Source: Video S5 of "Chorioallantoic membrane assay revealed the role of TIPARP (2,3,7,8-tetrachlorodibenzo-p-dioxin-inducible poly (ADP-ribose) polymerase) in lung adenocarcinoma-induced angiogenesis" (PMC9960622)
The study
The authors transplant human lung cancer cells, or organoids made from them, onto the CAM (the respiratory membrane) of fertilised hen eggs, and examine engraftment, invasion and blood vessels around the graft.

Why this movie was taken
It is the drug-treated member of a pair; Video S4 is the untreated one. Organoids (A549-OKS lung cancer cells, human umbilical vein endothelial cells and mesenchymal stem cells) were placed on the CAM on embryonic day 10. Filter paper (5.5-6.5 mm across) soaked in PBS with Bevacizumab, a drug targeting VEGF, was put near the graft on day 12; the site was observed on day 14. Blood flow was filmed with a TOKU Capillaro capillary microscope, in which moving red blood cells can be seen. No fluorescent marker is described: colours are those of the tissue and lighting. It is a single view; a later part is labelled "high power field". Frame interval and scale are not stated.

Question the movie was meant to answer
What do the vessels and blood flow around the graft look like after Bevacizumab treatment?

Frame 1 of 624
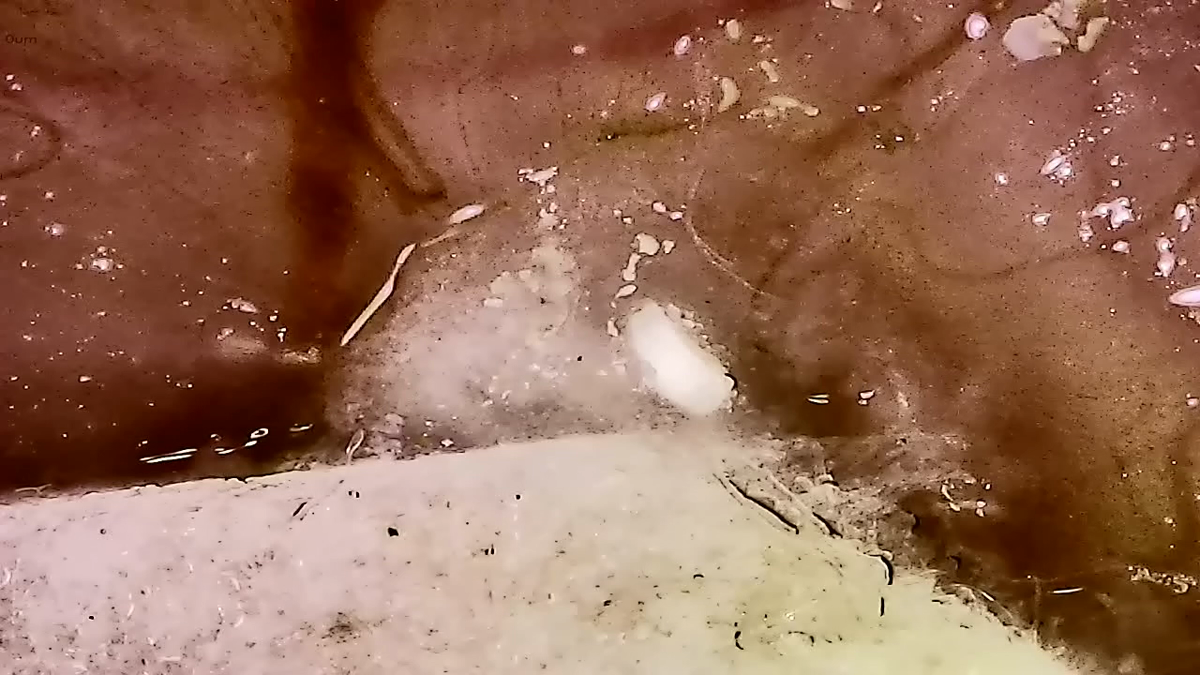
The chorioallantoic membrane is the chick embryo's breathing organ: the heart drives blood through allantoic arteries into a dense capillary sheet under the shell, where it takes up oxygen and returns by veins. In other work, tumour cells on this membrane secrete VEGF-A, which makes nearby endothelium sprout, dilate and leak. Here the graft's A549-OKS cells are the likely main source, while its human endothelial and mesenchymal stem cells could build and support vessels. Bevacizumab binds human VEGF-A, so the experiment asks what vessels and flow remain two days after that signal is blocked; how well it neutralises the chick's own VEGF cannot be judged here.

Haemoglobin darkens the blood-filled vessels. A broad trunk runs toward the graft site with a narrower branch curving beside it, and finer vessels cross the membrane on the other side. The cloudy, pale tissue with a dense white lump, against the straight-edged filter paper, is probably the organoid. Few vessels can be traced into it, which fits poor vascularisation, but opaque tissue could also hide them. The dark zone beside the paper may be pooled blood, a deeper vessel or shadow. One still frame cannot show whether blood is flowing, and a drug effect needs the untreated movie.

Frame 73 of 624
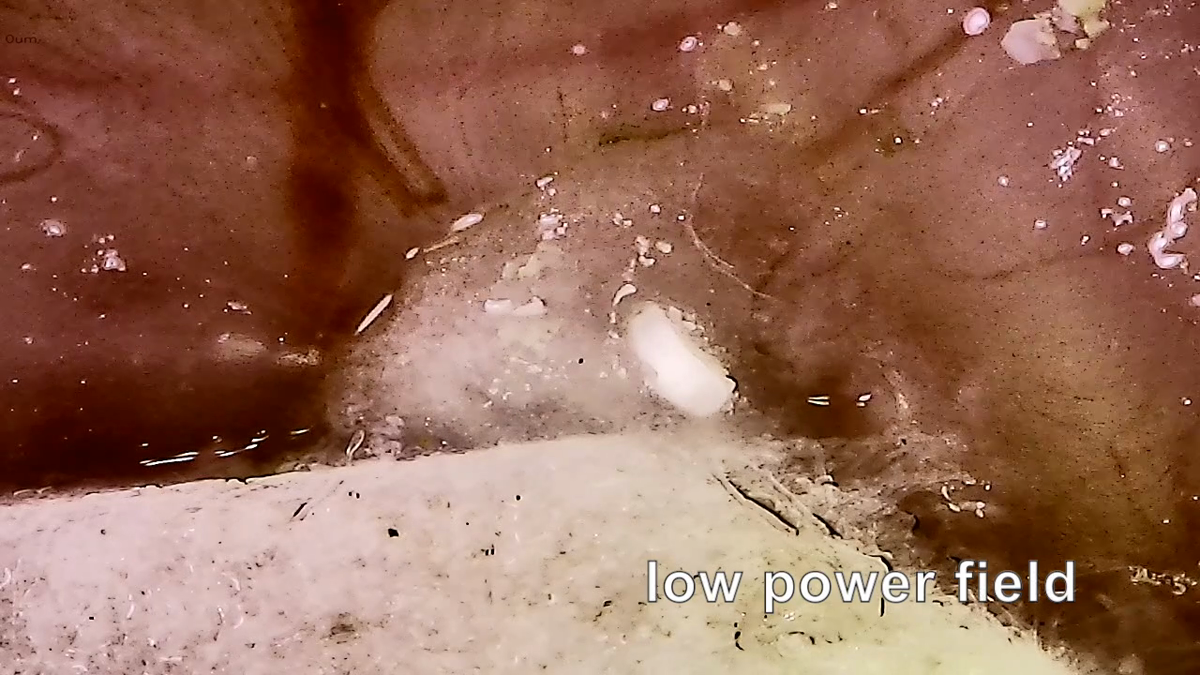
Something beneath the membrane is moving while the vessels and graft hold their arrangement. On the side of the graft nearer the white lump, the tissue beside the paper turns from dark to pale, darkens again, clears, then partly darkens once more, while the fine vessel crossing just above stays in place. Such a quick, reversible change under a fixed vessel is probably the embryo or its membranes shifting in the fluid below; at this age chick embryos move spontaneously and the amnion contracts. A heartbeat-linked change in blood filling is less likely, because the shading spreads across vessel boundaries. This weakens pooled blood as the explanation for darkness on that side; the dark zone near the trunk persists and remains unexplained.

The narrower branch is perfused: fine dark columns, probably packed red cells, step along it toward the graft from frame to frame. The fine vessel beyond the white lump shows weaker movement toward the graft too. The trunk is too dark to read. The trunk and branch keep their calibre, with no visible sprouting, regression or bleeding, so blood still reaches the graft's edge, though a Bevacizumab effect remains untested.

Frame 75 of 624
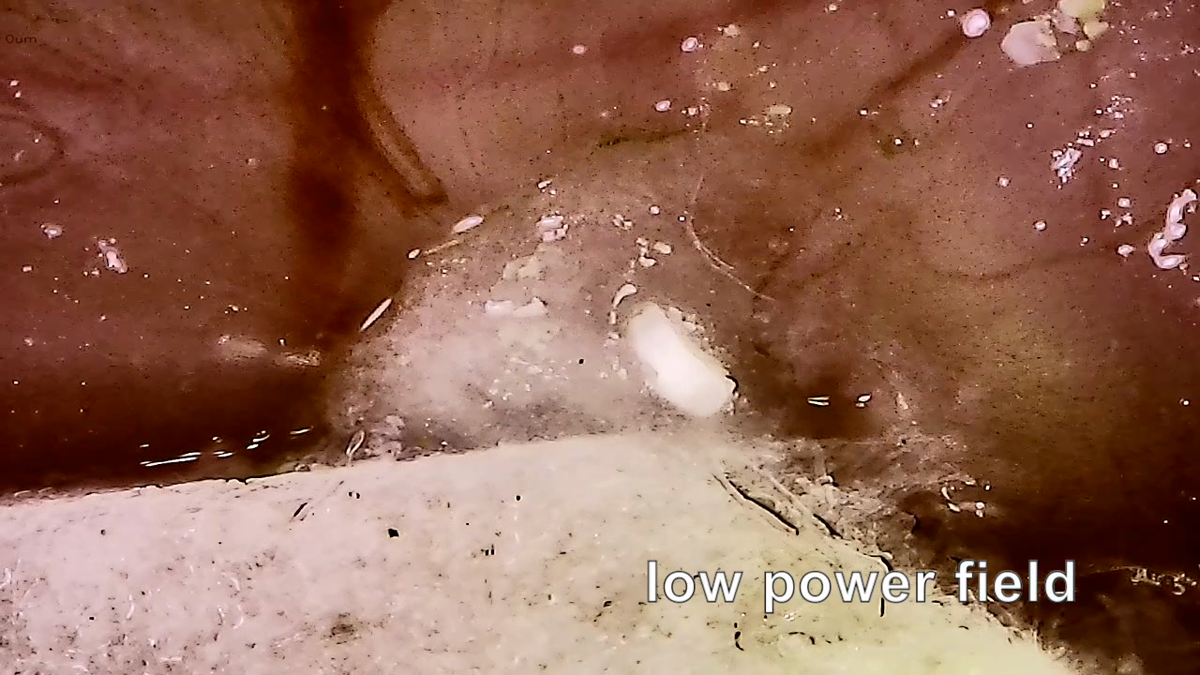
The movement beneath the membrane continues, now farther from the graft. Over just two frames, the pale patch beyond the white lump shrinks toward the graft and the membrane on its outer side and near the paper darkens, while the faint curved vessel crossing the patch stays in place and keeps its width. A pale structure, perhaps part of the embryo or its membranes, has probably slid or sunk away from the translucent membrane, so less light returns from below. A surge of blood into the capillary sheet could also darken tissue, but the smooth, shifting border ignores the vessel pattern, which makes that less likely. The whole field also changes tint slightly, so camera adjustment may add to the effect, though it would not explain a change this local.

The change is too quick for vessel growth or pruning. The trunk, its branch and the graft look the same, so this darkening should not be read as bleeding or a Bevacizumab response.

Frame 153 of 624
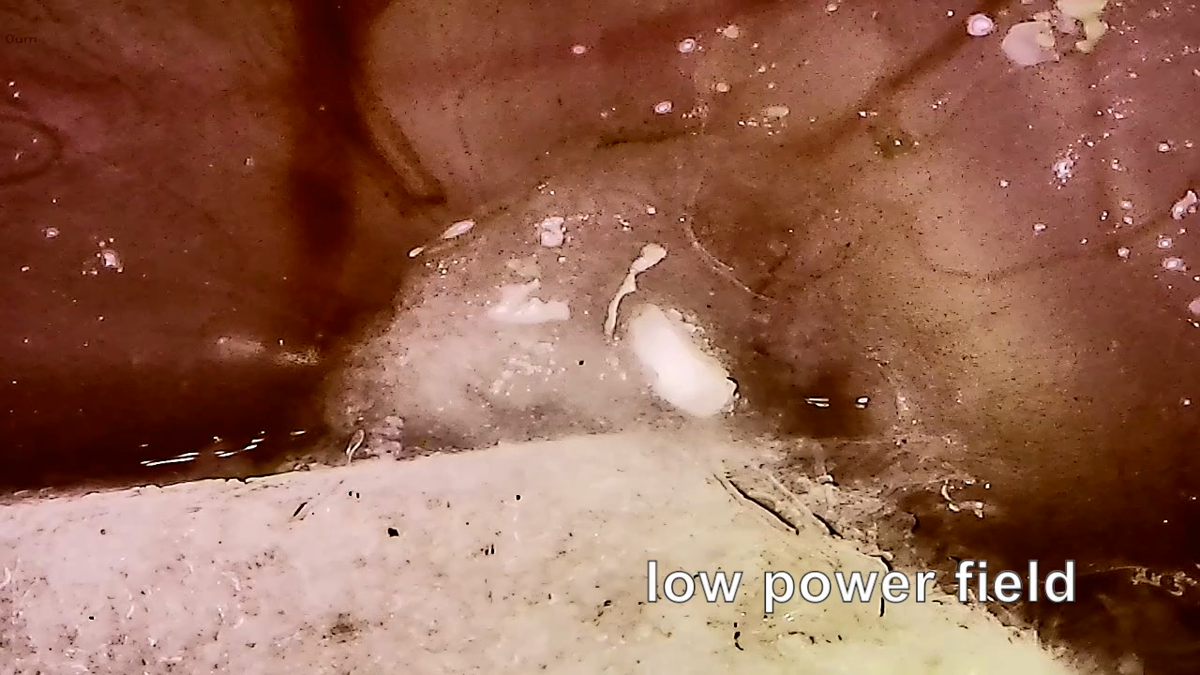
The pale body under the membrane keeps moving back and forth, so the earlier darkening was one swing of a repeated movement, not a lasting withdrawal. Beyond the white lump, the pale area almost disappears near the paper, returns, spreads down to the paper's edge, then draws back. This irregular path fits the embryo shifting, or being rocked by amnion contractions, better than blood filling the capillaries.

Just after the pale body first sinks, the membrane on the trunk side pales strongly and soon darkens again. The trunk pales with it, and the graft and paper brighten a little at the same moment, so the camera resetting its exposure is likelier than vessels emptying, though it may not explain all of it. The wet highlights on the graft and outer membrane change shape late in the interval, probably because the membrane tilts; the new bright strip beside the lump is reflection, not tissue growth.

The faint curved vessel looks clearer when the tissue behind it is pale, but does not visibly widen. Dark columns of probable red cells keep moving toward the graft in this vessel and in the branch. Perfusion therefore continues while the body below moves, and nothing here shows vessel remodelling.

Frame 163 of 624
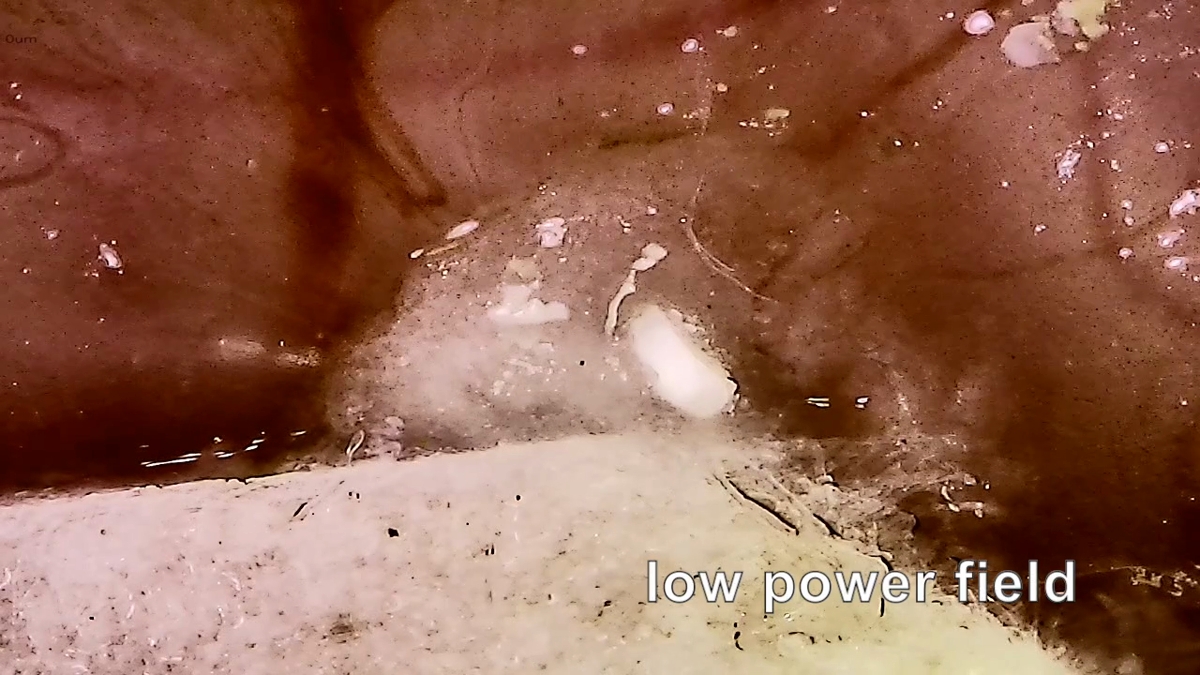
The pale body beneath the membrane now slides outward, away from the graft, and then seems to sink or leave. The membrane beyond the white lump darkens first on its graft side, while the brightest part of the pale area shifts outward. Most of the darkening comes in one quick sweep midway through the interval, leaving only a faint pale remnant farther out. At frame 75 the pale area shrank toward the graft instead, so the body does not follow one fixed path. That fits an embryo rolling or being rocked by its amnion better than a pulse of blood, which should fill the capillary bed along its supply vessels.

The fine curved vessel holds its course as the shading passes. Its inner part fades against the darker background, while its outer part stays traceable where paler tissue remains behind it. This is probably lost contrast, not lost blood. The trunk, branch and graft are unchanged, so there is still no evidence of pruning or a drug response.

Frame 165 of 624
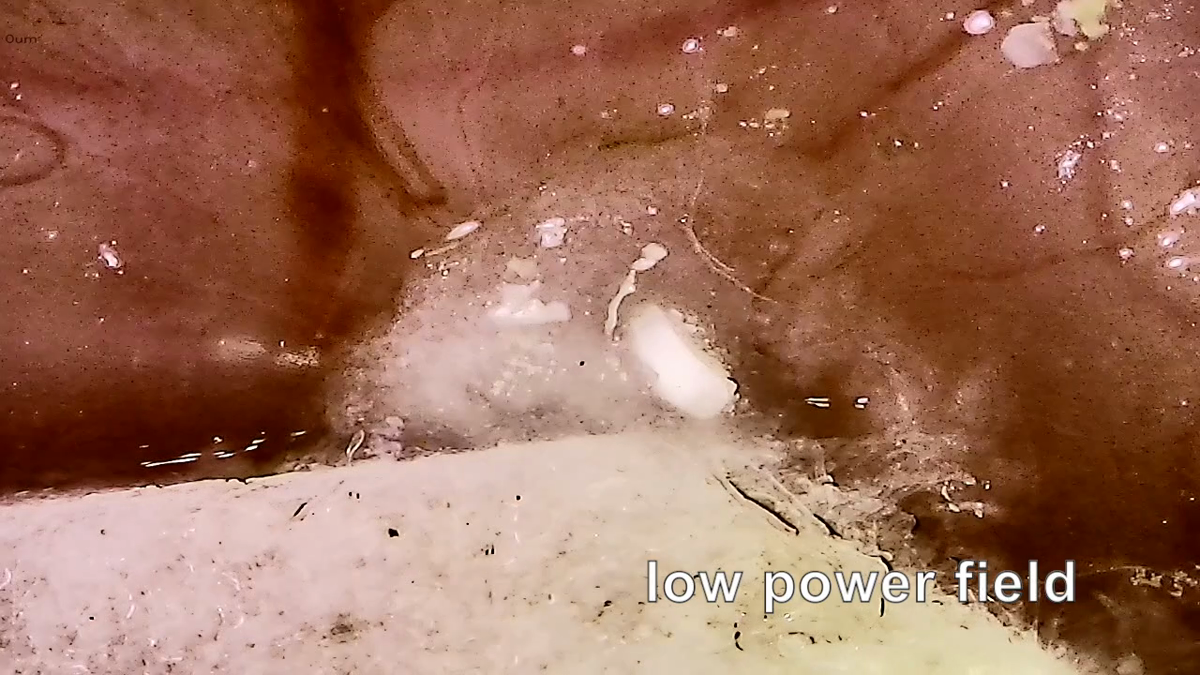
The membrane, its vessels and the graft do not visibly change over these two frames. Everything brightens in one step: the trunk, the membrane on both sides of the graft and the dark zone beside the paper all gain about a quarter, and even the bloodless filter paper brightens slightly. Nothing moves. Coming straight after the pale body left, this is probably the camera raising its exposure for a darker field, not blood leaving the capillaries. A real fall in filling should be local or should narrow the trunk, and neither the trunk nor its branch changes width.

Beyond the white lump the membrane stays comparatively dark, so the pale body, probably the embryo or its membranes, has not swung back and may be pausing between movements. The dark zone between trunk and paper keeps its place and outline, which fits a fixed shadow, a fold or pooled blood; these frames cannot separate them. Two frames are too few to follow red cells.

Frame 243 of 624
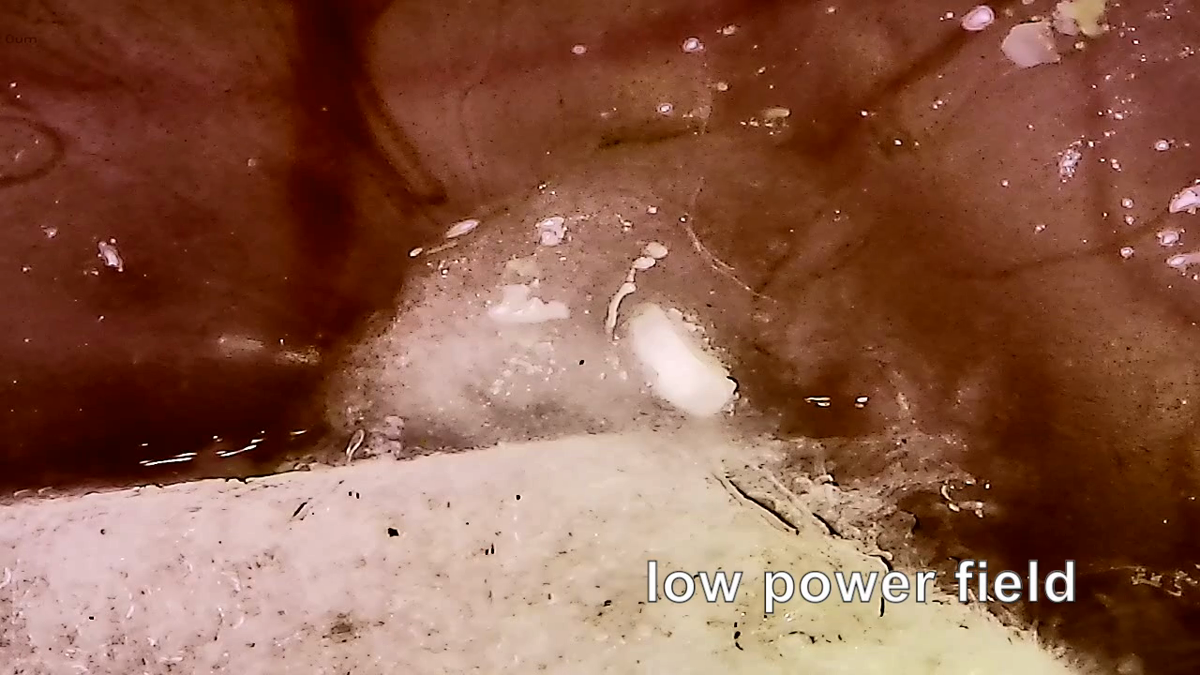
The vessels around the graft stay perfused while the field first brightens a little more, then darkens gradually, most clearly late in the interval. The trunk, the membrane on both sides of the graft and the dark zone beside the paper lose similar shares of their brightness, and the paper and white lump dim slightly with them. This mostly reverses the recent brightening, so a camera exposure change is the simplest explanation. A deeper embryo or fuller capillaries could add to it, but neither should darken trunk and membrane so evenly on both sides. The pale body, probably the embryo or its membranes, has not returned beyond the white lump.

The dark zone beside the paper blends into the membrane above because both are dimmer, so this says little about its depth. The trunk and its branch keep their course and width. Dark columns, probably red cells, keep stepping down the branch toward the graft. The fine vessel beyond the white lump shows the same movement more clearly now that the tissue behind it is still. No sprouting, bleeding or pruning is visible.

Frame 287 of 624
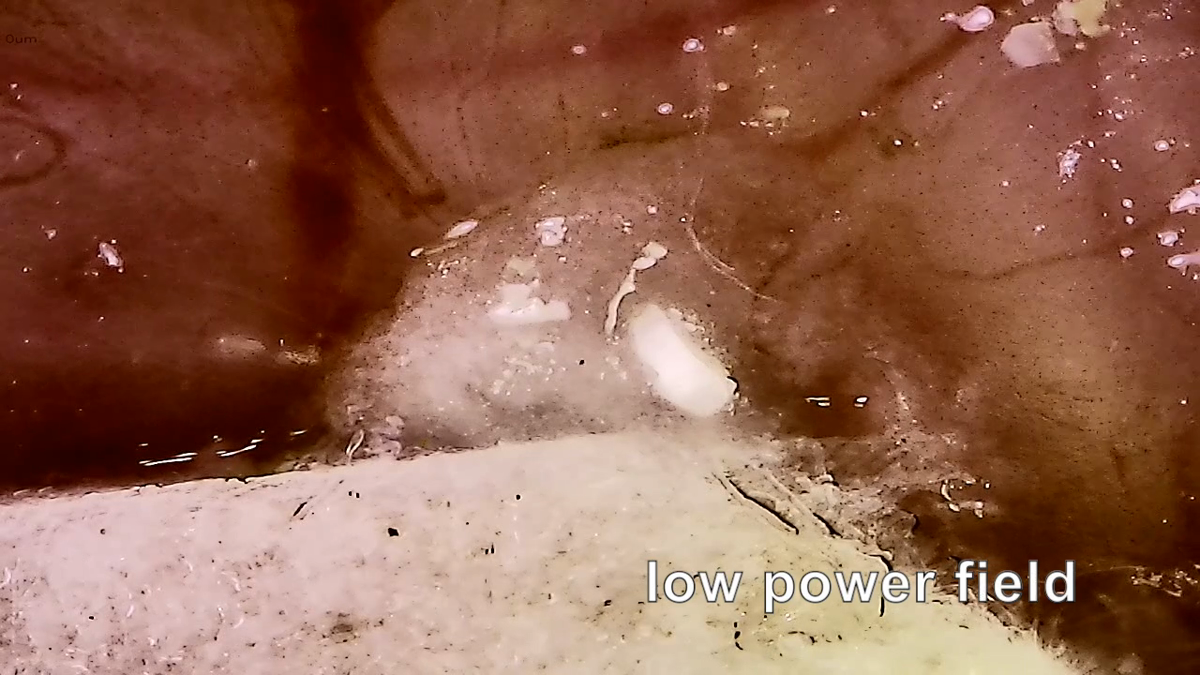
The pale body beneath the membrane, probably the embryo or its membranes, is drifting back under the outer side of the graft. Beyond the white lump the tissue pales gradually, mostly in the first half of the interval, and the dark area shrinks toward the graft and the paper before nearly settling. This is slower than the sweep that darkened it earlier, so the return looks more like settling or floating back than a kick, though the frame interval is unknown.

The fine vessel crossing this area keeps its path and width, and its inner part stands out better as the tissue behind it brightens. That supports the earlier view that it lost contrast, not blood, as does the movement of dark columns along its outer part toward the graft.

The membrane around the trunk pales only slightly, and the trunk with it, which camera adjustment could explain; beyond the lump the change is several times larger and so must be local. The trunk, branch and graft hold their form, giving no sign of remodelling, and probable red-cell columns still advance down the branch toward the graft.

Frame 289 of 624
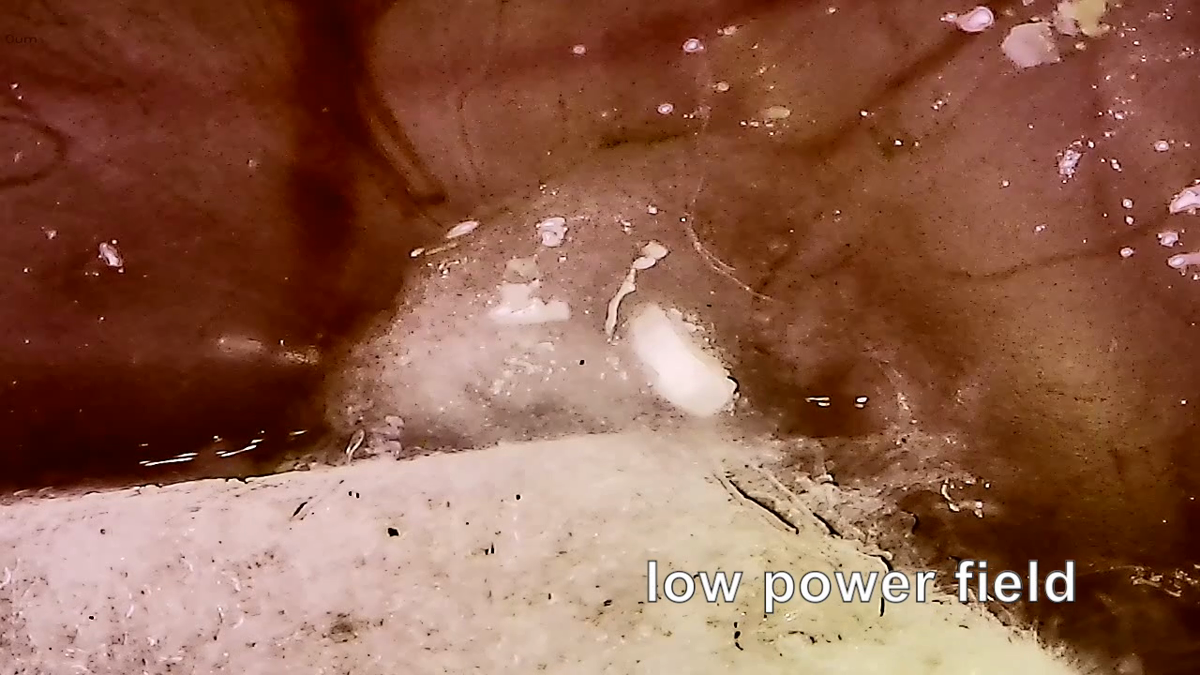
The membrane, its vessels and the graft do not visibly change over these two frames. The whole field, filter paper included, becomes slightly darker and its speckle is crisper, but nothing moves. A similar step without motion appeared around frame 165, so this is probably the camera or video compression again, not capillaries emptying or filling.

The pale body below, probably the embryo or its membranes, stays under the outer membrane with its soft border in the same place, which fits the settling described in the last note. The shallow, curved vessel crossing that region keeps its course and width and can be traced a little more clearly, but the overall sharpening accounts for that without any extra blood. The trunk and its branch also keep their calibre. So short a steady stretch says nothing about Bevacizumab, which would act on vessels over hours to days, and two frames are too few to follow red cells.

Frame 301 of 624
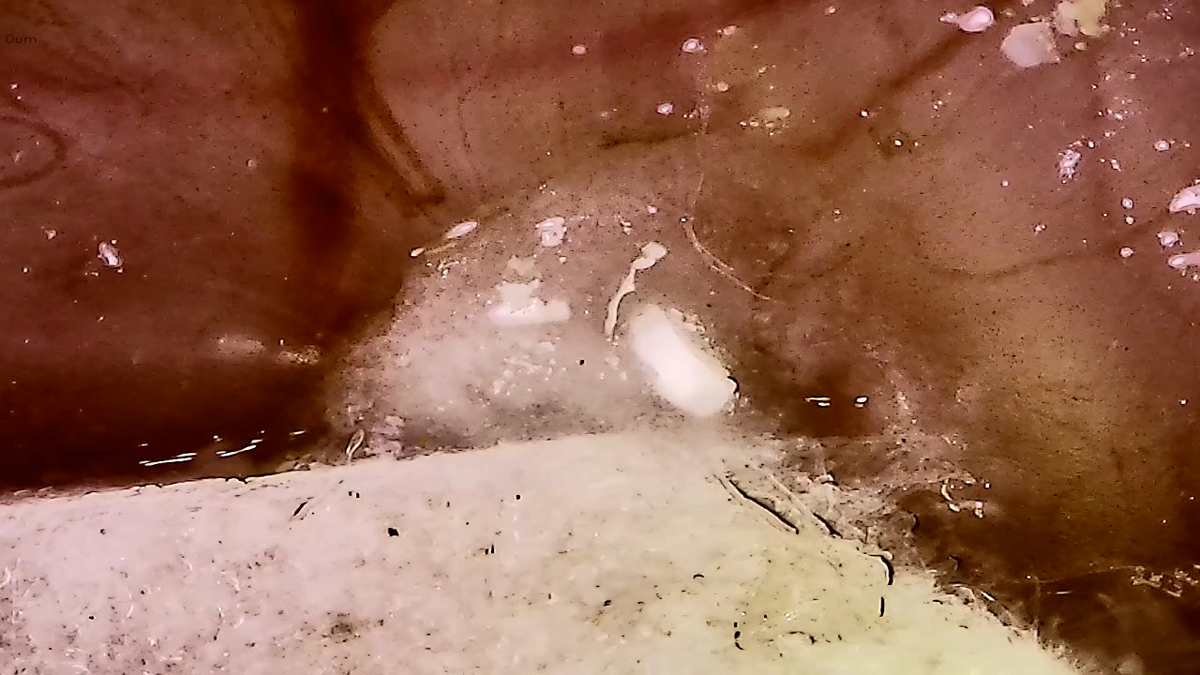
The graft and its surrounding vessels hold steady over this interval, and the pale body below, probably the embryo or its membranes, still rests under the outer membrane. Its soft border barely shifts, which supports the earlier idea that it has settled after drifting back. The membrane becomes slightly paler, but so do the graft and the filter paper, which carries no circulation, so this is probably exposure or compression rather than capillaries emptying.

The trunk, its curved branch and the fine vessel beyond the white lump keep their course and width. Steady calibre alone could describe a stalled, blood-filled vessel, but the fine vessel is not stalled: dark columns, probably red cells, slide along it toward the graft. The branch showed the same movement until just before this interval, which is too short to read it again. Nothing here separates a Bevacizumab effect from the normal state of the membrane.

